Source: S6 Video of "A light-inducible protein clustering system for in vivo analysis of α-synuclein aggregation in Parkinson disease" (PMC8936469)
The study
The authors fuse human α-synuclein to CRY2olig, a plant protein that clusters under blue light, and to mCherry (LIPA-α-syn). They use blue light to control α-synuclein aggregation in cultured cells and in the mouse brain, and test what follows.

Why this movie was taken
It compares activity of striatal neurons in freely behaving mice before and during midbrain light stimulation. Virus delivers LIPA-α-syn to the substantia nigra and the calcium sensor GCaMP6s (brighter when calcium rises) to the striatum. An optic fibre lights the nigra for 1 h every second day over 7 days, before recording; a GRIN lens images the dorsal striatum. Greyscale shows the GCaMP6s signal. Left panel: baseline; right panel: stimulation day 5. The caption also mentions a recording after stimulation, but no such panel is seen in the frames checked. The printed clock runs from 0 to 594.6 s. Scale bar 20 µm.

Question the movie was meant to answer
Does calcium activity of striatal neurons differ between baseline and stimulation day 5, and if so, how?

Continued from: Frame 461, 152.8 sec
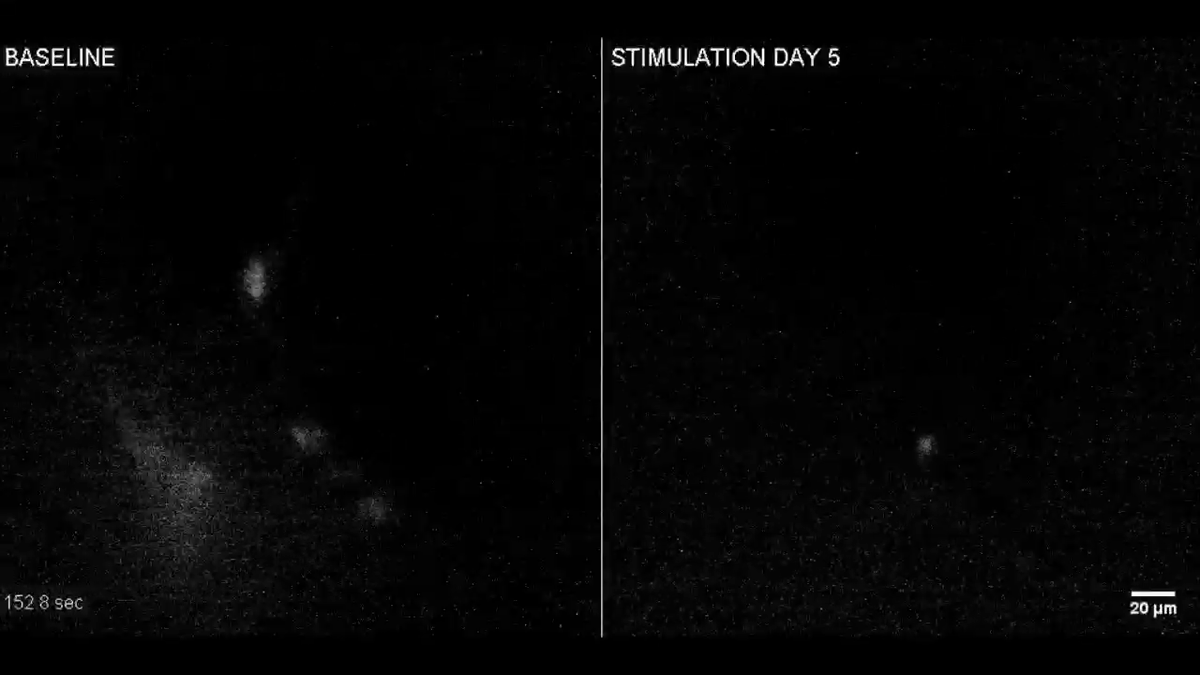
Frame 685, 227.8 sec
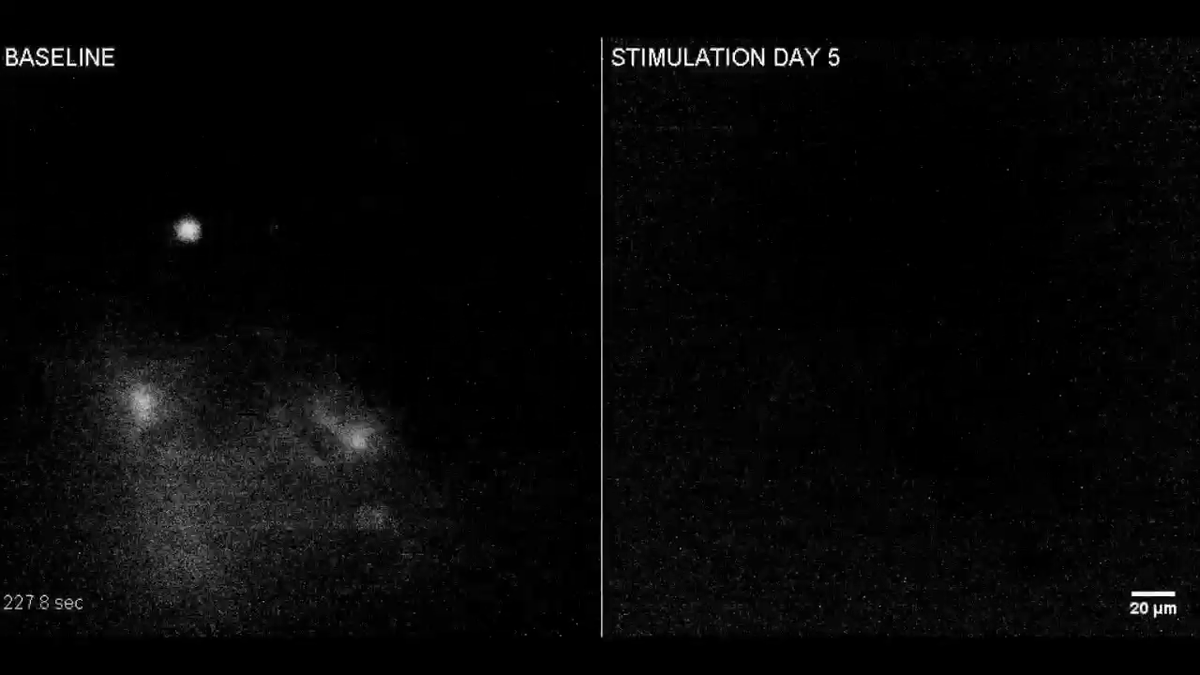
Day 5 striatal neurons have gone quiet while baseline neurons keep cycling, reversing the early contrast. The branched day 5 neuron's last faint signal is gone by about 157 s. One dim soma far from it lights at 165.8 s and again at 171.4 s, and then no cell body lights up to 227.8 s in images about 1 s apart, so this is a real pause in visible events. The cells probably sit near resting potential with too little excitatory input. In other mice, striatal calcium events are rare during immobility (PMC8163504), so a resting mouse could explain this; weaker D1 drive or a focus change are alternatives.

At baseline, a close pair of spots lights in step at 158, 183 and 207 s, as expected from shared input or one cell and its process. A lower soma, dim at 152.8 s, is brilliant at 174.8 s with a short tapering process, probably proximal dendrite, fires again up to 187.4 s, and returns from 200 to 210 s, with dark gaps between. Such resets fit repeated spike bursts with full calcium clearance. At 226.6 to 227.8 s three somata are bright amid broad haze, one of them the compact cell active at 133.8 s, suggesting shared drive to an ensemble that mixes reused and new cells. My earlier impression that day 5 is more active therefore does not hold across the recording so far.

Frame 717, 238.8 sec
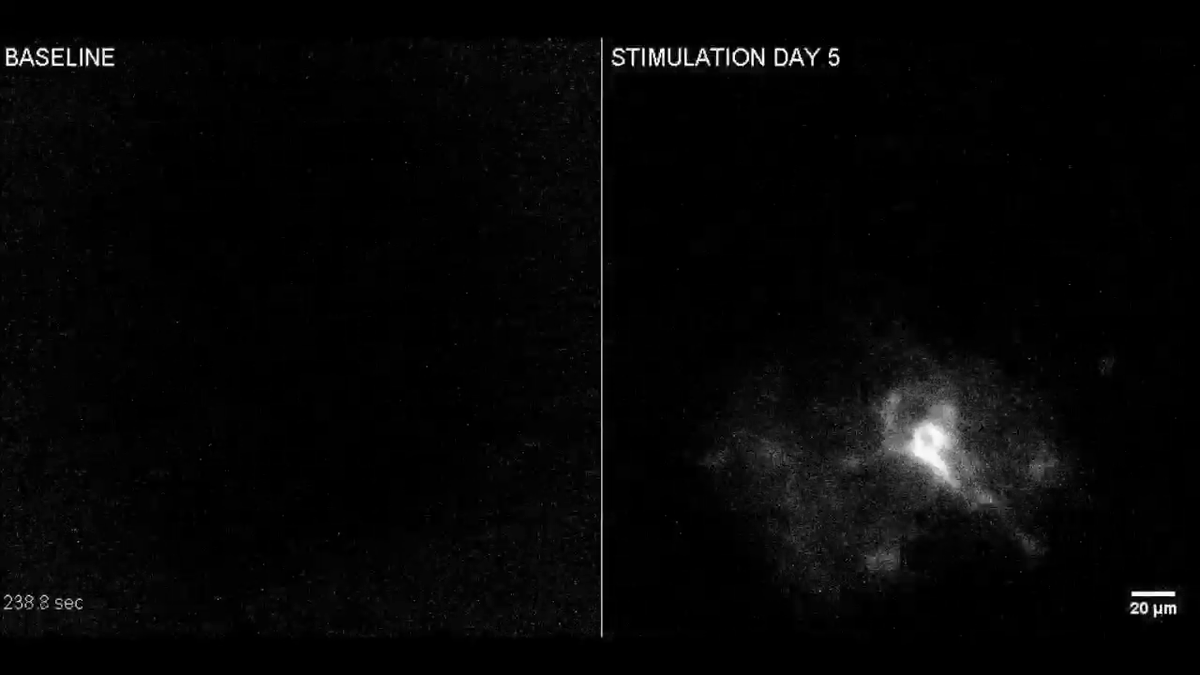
The branched day 5 neuron, at the same site as before, ends about a minute of silence with an abrupt burst, so the circuit can still drive it. The cell is dark at 236.8 s, when only faint spots show nearby. At 237.8 s broad haze and a ring-like outline rise first, and by 238.8 s the soma is brilliant, with signal along a process of roughly 65 µm and in shorter arms on the opposite side. The haze leading the soma by about 1 s suggests that convergent cortical or thalamic input recruited surrounding dendrites before the cell fired hard, with dendritic calcium channels opening alongside somatic spiking. The soma's dark centre fits a nucleus whose signal is still lower than the cytoplasm's. The same soma had no dark centre in earlier events, for example at 94.6 s, so this does not show that GCaMP6s is kept out of its nucleus. Its sharpness makes lost focus a less likely cause of the silence.

Baseline neurons do the reverse. The upper soma dims as new neighbours light at 229.8 s, then successive, weaker sets of cells flicker until the field is dark at 238.8 s, probably as shared drive wanes. Day 5 is again concentrated in one strong event, while baseline is spread across several cells.

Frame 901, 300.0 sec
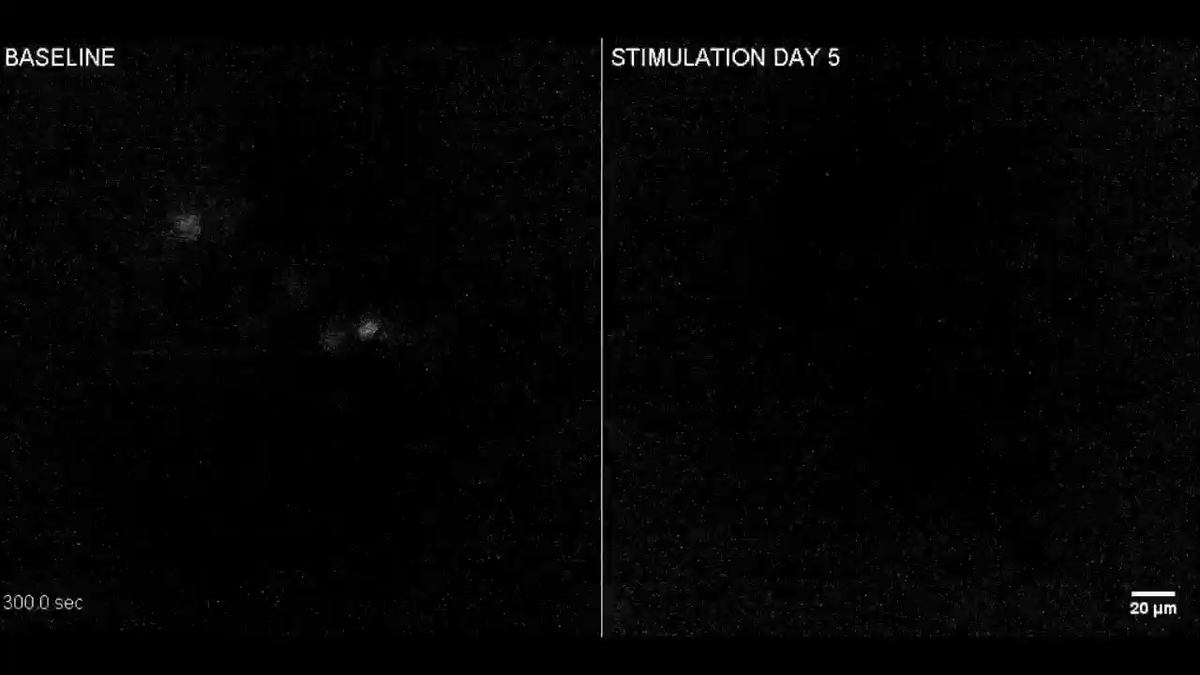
The day 5 burst ends and the striatum goes quiet. The branched neuron drops to a faint soma by 248.8 s, with its dendrites and the neighbourhood haze gone and one co-active spot about 55 µm away still dimly lit. The soma's rim is the brighter part at first, but from 245.8 s its centre is as bright or brighter, as expected if calcium signal reaches the nucleus and clears from it later than the cytoplasm. Clearance within about 12 s, faster than the 18 s tail after the larger burst at 134 s, could reflect fewer trailing spikes or a smaller load. After 251 s the only day 5 signal is a very faint blur at the upper, haloed neuron's site at about 294 s.

Baseline neurons are also mostly quiet. One soma fires alone at 252.8 s, reaching over half the display range, and is gone by 256.6 s. Faint flickers follow until a weak group at 292.0 s, two upper somata at 294.0 s, and an upper soma with a close pair about 17 µm apart at 300.0 s, probably under renewed shared excitatory input. Because baseline also goes some 35 s with only flickers, silence alone is weak evidence for lost dopamine drive on day 5. The sessions were recorded separately, so their matching quiet is coincidental.

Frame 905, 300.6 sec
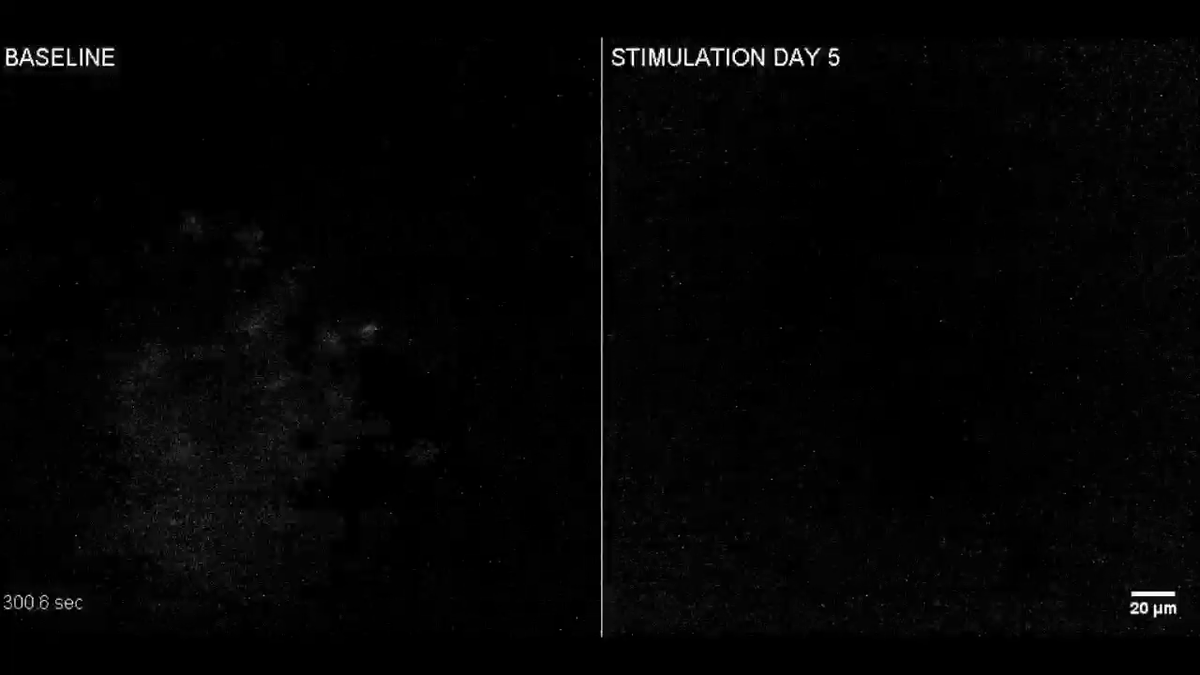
At baseline, a broad patch of striatum roughly 115 µm across gains diffuse, dim GCaMP6s signal in 0.6 s. A volley of cortical or thalamic input could do this by loading calcium into many fine dendrites and out-of-focus cells together, since GCaMP6s can rise within a few hundred milliseconds. A few faint spots appear with the haze, including one about 60 µm from the close pair, so a wider ensemble may be joining.

The upper soma loses most of its signal and the close pair dims in the same interval. GCaMP6s usually needs longer to release calcium, so these neurons probably did not simply stop firing. A small brain movement or frame-by-frame background subtraction could both dim the somata and reveal the haze, which makes the apparent recruitment tentative.

Day 5 neurons stay dark, so this interval adds no evidence about their excitability.

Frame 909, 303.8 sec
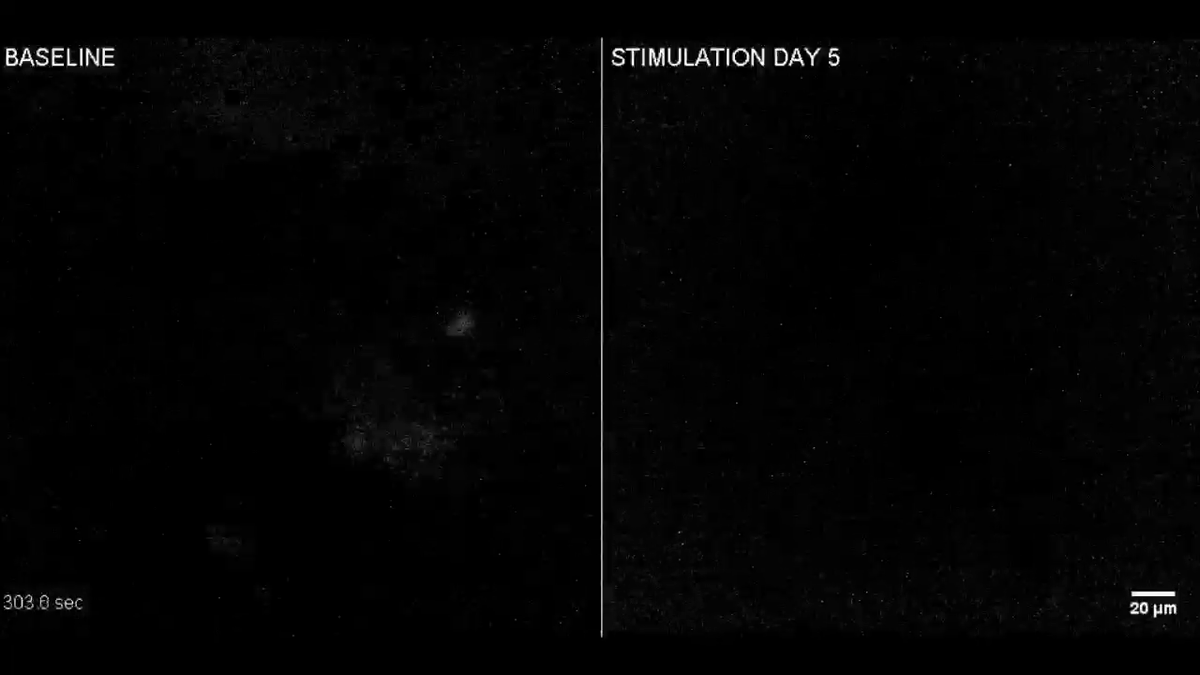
The baseline striatum turns its diffuse rise into a short ensemble event, which strengthens the case for real recruitment at 300.6 s. By 302.0 s the haze is brighter and three neurons stand out: two somata about 80 µm apart, each sitting in its own glow, and a compact one about 70 µm from the nearer of them. A shared cortical or thalamic volley probably loaded fine dendrites and out-of-focus cells first, then drove these neurons to spike. The earlier close pair is no longer distinct, so the active set has changed.

By 303.8 s the two haze-bound neurons leave only faint traces, while the compact one stays lit and probably spiked longer. That difference argues against a focus shift as the whole explanation. Losing most of the haze in 1.8 s is still quick for GCaMP6s, so background processing may exaggerate the decline.

Day 5 neurons stay dark throughout, extending their quiet period.

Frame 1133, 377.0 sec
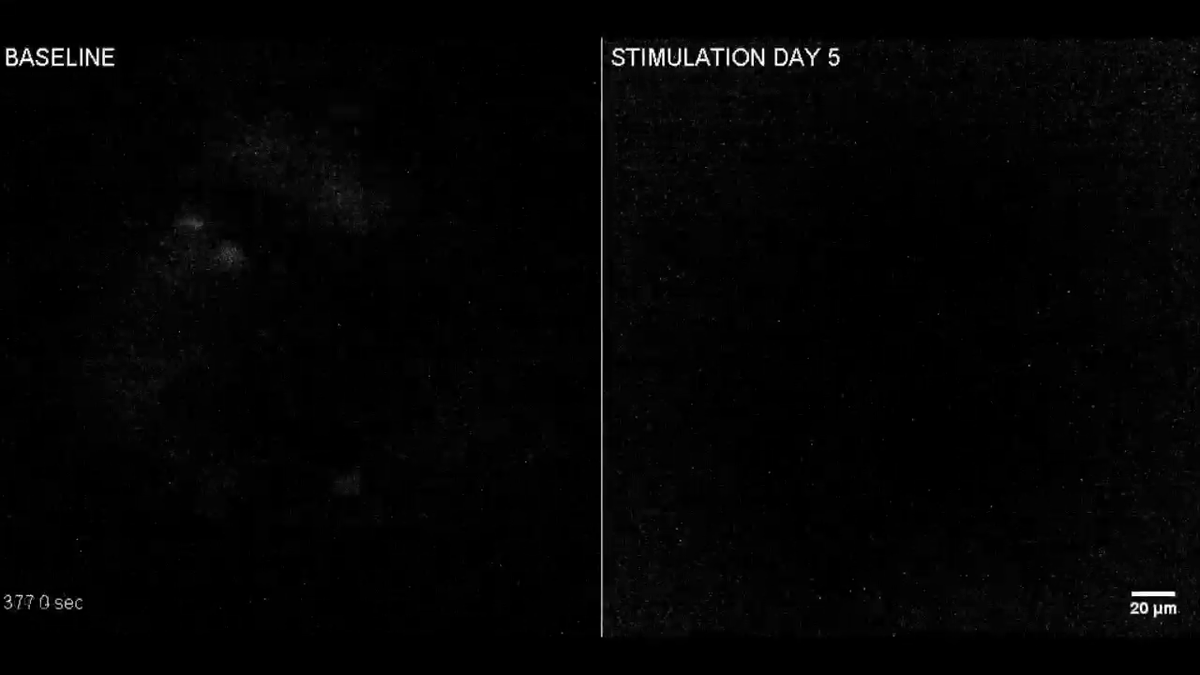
Baseline striatal neurons stay active in shifting groups, while day 5 neurons fire one short, weak sequence. After groups at 313.0 and 318.0 s, two baseline somata about 85 µm apart are bright within broad haze at 328.0 s, probably under strong shared cortical or thalamic input. The compact upper soma is brilliant at 337.0 s. At 345.0 s it fires again as the largest baseline haze so far lights about 10,000 µm², and by 347.6 s a lower soma, at the site active around 175 to 210 s, is brilliant with its tapering process. Reuse of both cells in different company suggests that each draws on several partly shared inputs. Dim somata at familiar positions are lit again at 377.0 s.

On day 5, after some 100 s with almost nothing, a haze rises at the haloed upper neuron's site at 347.6 s, a soma about 24 µm from it lights at 351.6 s, the neighbour that fired at 18.6 s lights at 353.6 s with a thin process, and two further cells follow at 356.6 s. All are gone by about 360 s. None exceeds about a third of the display range. The cells can therefore still be recruited in turn and clear their calcium. Broader, stronger recruitment at baseline now fits reduced excitatory response on day 5, but behaviour and field differences could also explain it.

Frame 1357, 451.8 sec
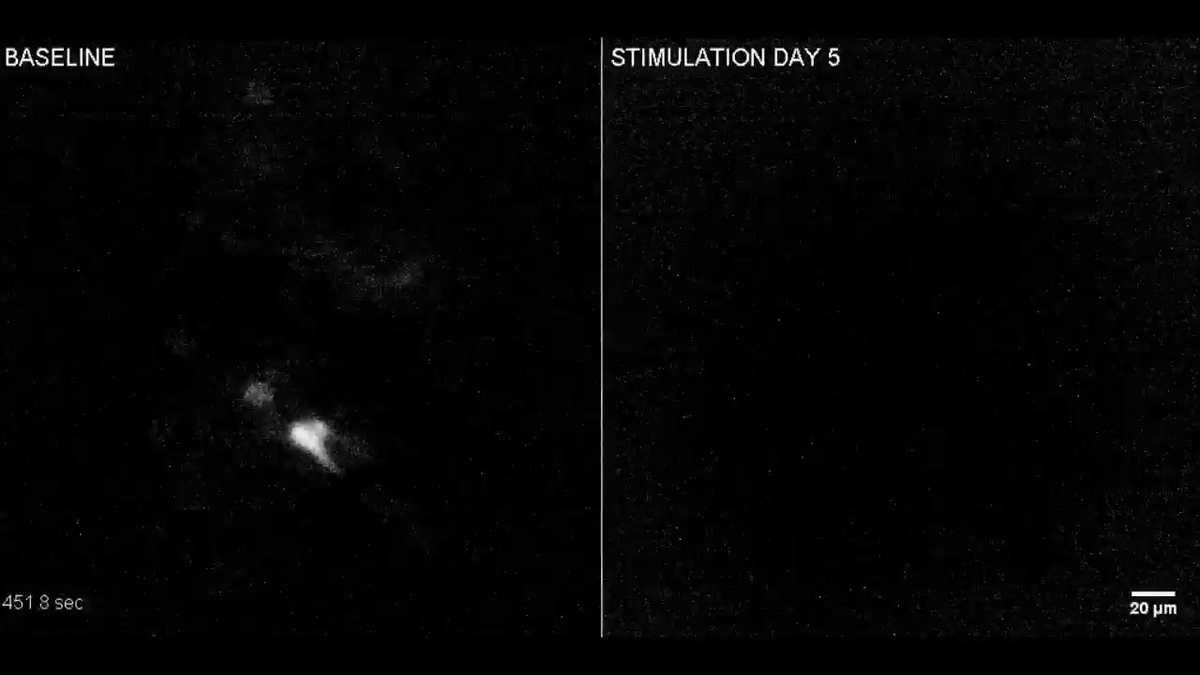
Baseline striatal neurons are active almost without a break, while day 5 neurons give only isolated events. Wide baseline ensembles with haze rise at 381.0, 400.0, 425.0 and 440.2 s, fitting strong shared volleys. One compact upper soma fires repeatedly, including at 390.0, 402.0 and 432.2 s, going dark between. A lower neuron stays lit from about 384 to 400 s and is brilliant at 451.8 s with a tapering proximal process, so long, strong events are not special to day 5. Its neighbour about 16 µm away can be lit with it, as at 392 to 394 s, or without it, as at 440.2 s. The two look independent rather than alternating, so mutual inhibition is not needed to explain them.

On day 5, the cell lit at 356.6 s fires at 379.0 s, the far-end body and process glow faintly at 393 to 396 s, a compact soma lights at 424.0 s, and the cell first seen at 8.6 s fires at 435.2 s with weak haze. At 447.2 s the branched neuron itself returns, weakly, as a rim around a dark centre with the start of its dendrite. Several early cells are therefore still in view, alive and able to fire, which argues against loss of the field. Events reach under half the display range, last a few seconds and recruit one or two cells. Reduced drive would fit, but behaviour differences could explain it equally.

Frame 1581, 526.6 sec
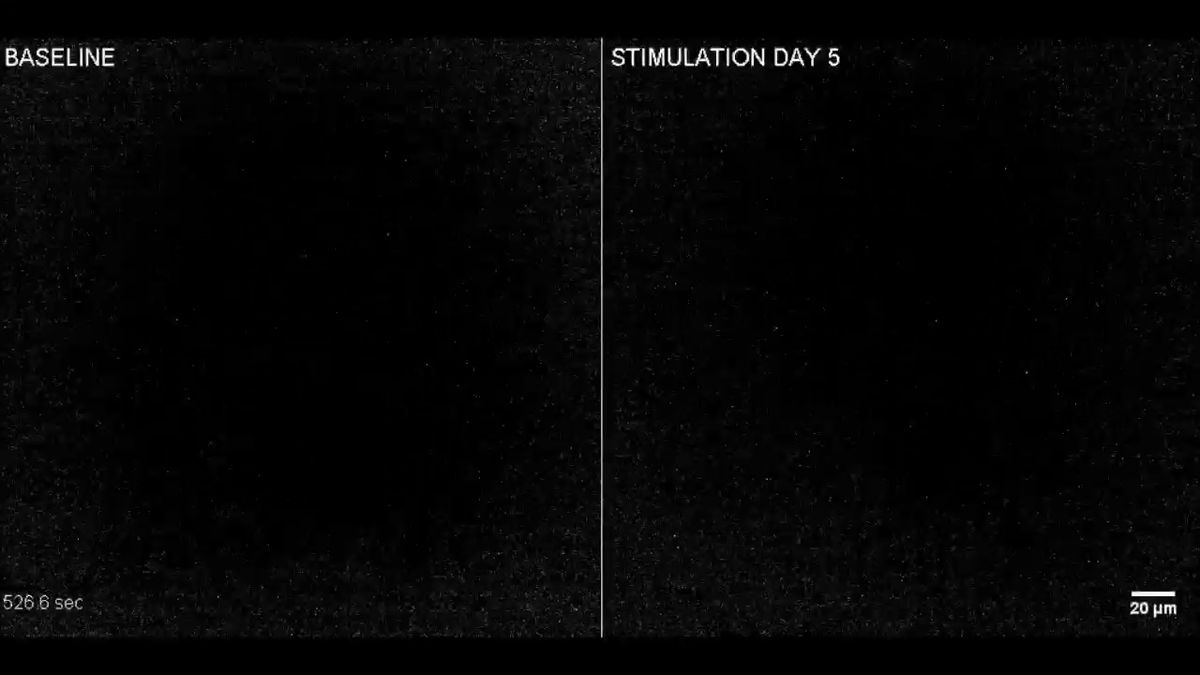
Day 5 striatal neurons produce their last group event before both sessions quieten. One compact soma fires at 458.2 s, two somata about 75 µm apart light within haze at 462.2 s, and from 469.2 to 473.4 s at least four upper cells fire in quick succession amid broad haze covering up to about 4,800 µm². All have cleared by about 475 s. The circuit can therefore still recruit a neighbourhood on day 5, probably through a shared cortical or thalamic volley, which limits any claim that recruitment has failed. At 497.6 s the beaded process and its far-end body glow faintly while the branched soma stays dark. That again suggests local dendritic calcium entry or a separate cell at the end.

Baseline neurons pass signal between small sets before going dark. A haze event with the brilliant lower cell at 453.2 s clears by about 459 s, and two upper somata about 39 µm apart are lit at 464.2 s. At 488.6 s the dimmer of that pair's positions is lit with a different neighbour about 32 µm away, so one neuron probably joined two ensembles in turn. Single cells light at 481.6, 518.6 and 523.2 s, and nothing at 526.6 s. The shared late quiet says little about dopamine, since resting behaviour could produce it in either session.

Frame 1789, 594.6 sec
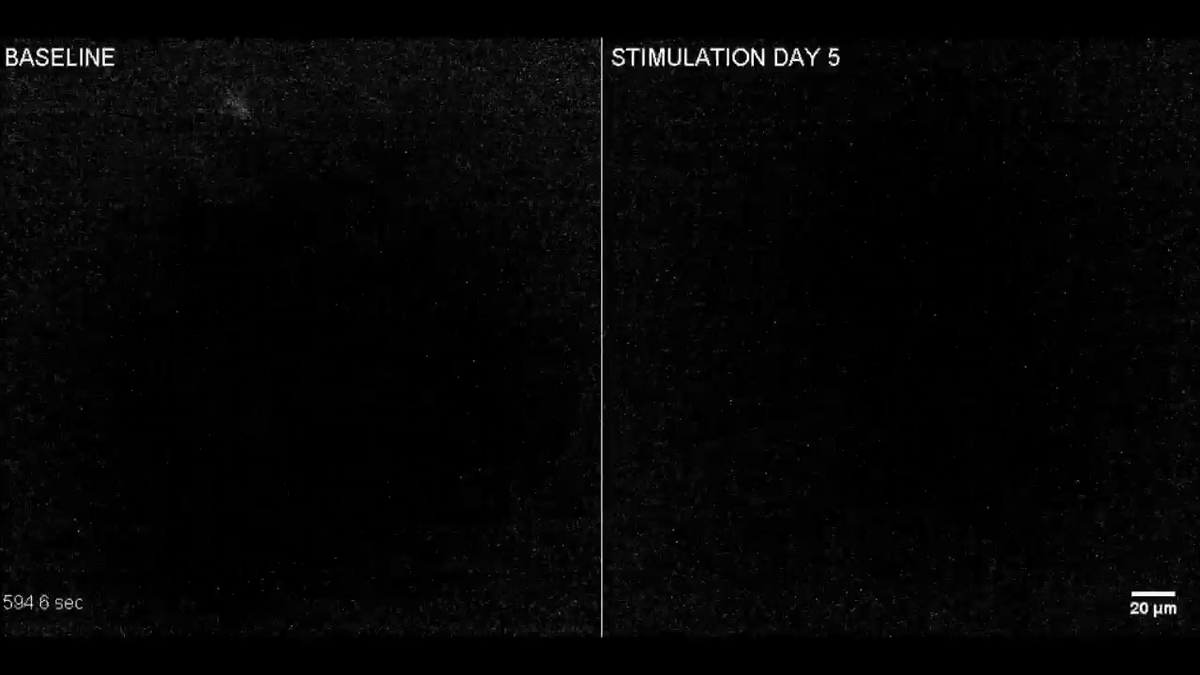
Baseline striatal neurons resume rotating through small ensembles, while day 5 neurons give one brief event. At baseline one soma lights at 537.6 s, an elongated cell with dimmer neighbours and haze at 549.6 s, then two somata nearly 100 µm apart at 560.6 s. These changing sets probably reflect shifting cortical or thalamic input. From 573 s a wider group with haze fires, and by 577.0 s the lower neuron is lit among several neighbours. It dims, is brilliant again at 582 to 583.0 s with signal running into a tapering dendrite, and fades by 590 s, which suggests at least two spike bursts. Only a faint upper patch remains at 594.6 s.

On day 5, a thin process shows faintly at 574.0 s and one soma, at the site lit at 379.0 s, fires at 576.0 s and is nearly gone a second later.

Over the whole recording, day 5 activity is dense before about 150 s and sparse afterwards, with cell-level signal in most early images but about a tenth of later ones, whereas baseline activity recurs throughout. Weaker dopamine support of D1 neurons could lower their response to glutamate; in mice with dopamine lesions, fewer direct-pathway neurons become active (PMC8163504). Neither dopamine nor cell type is shown here, and behaviour, field or focus differences remain alternatives. Day 5 cells kept firing and clearing calcium, so silence does not imply death.

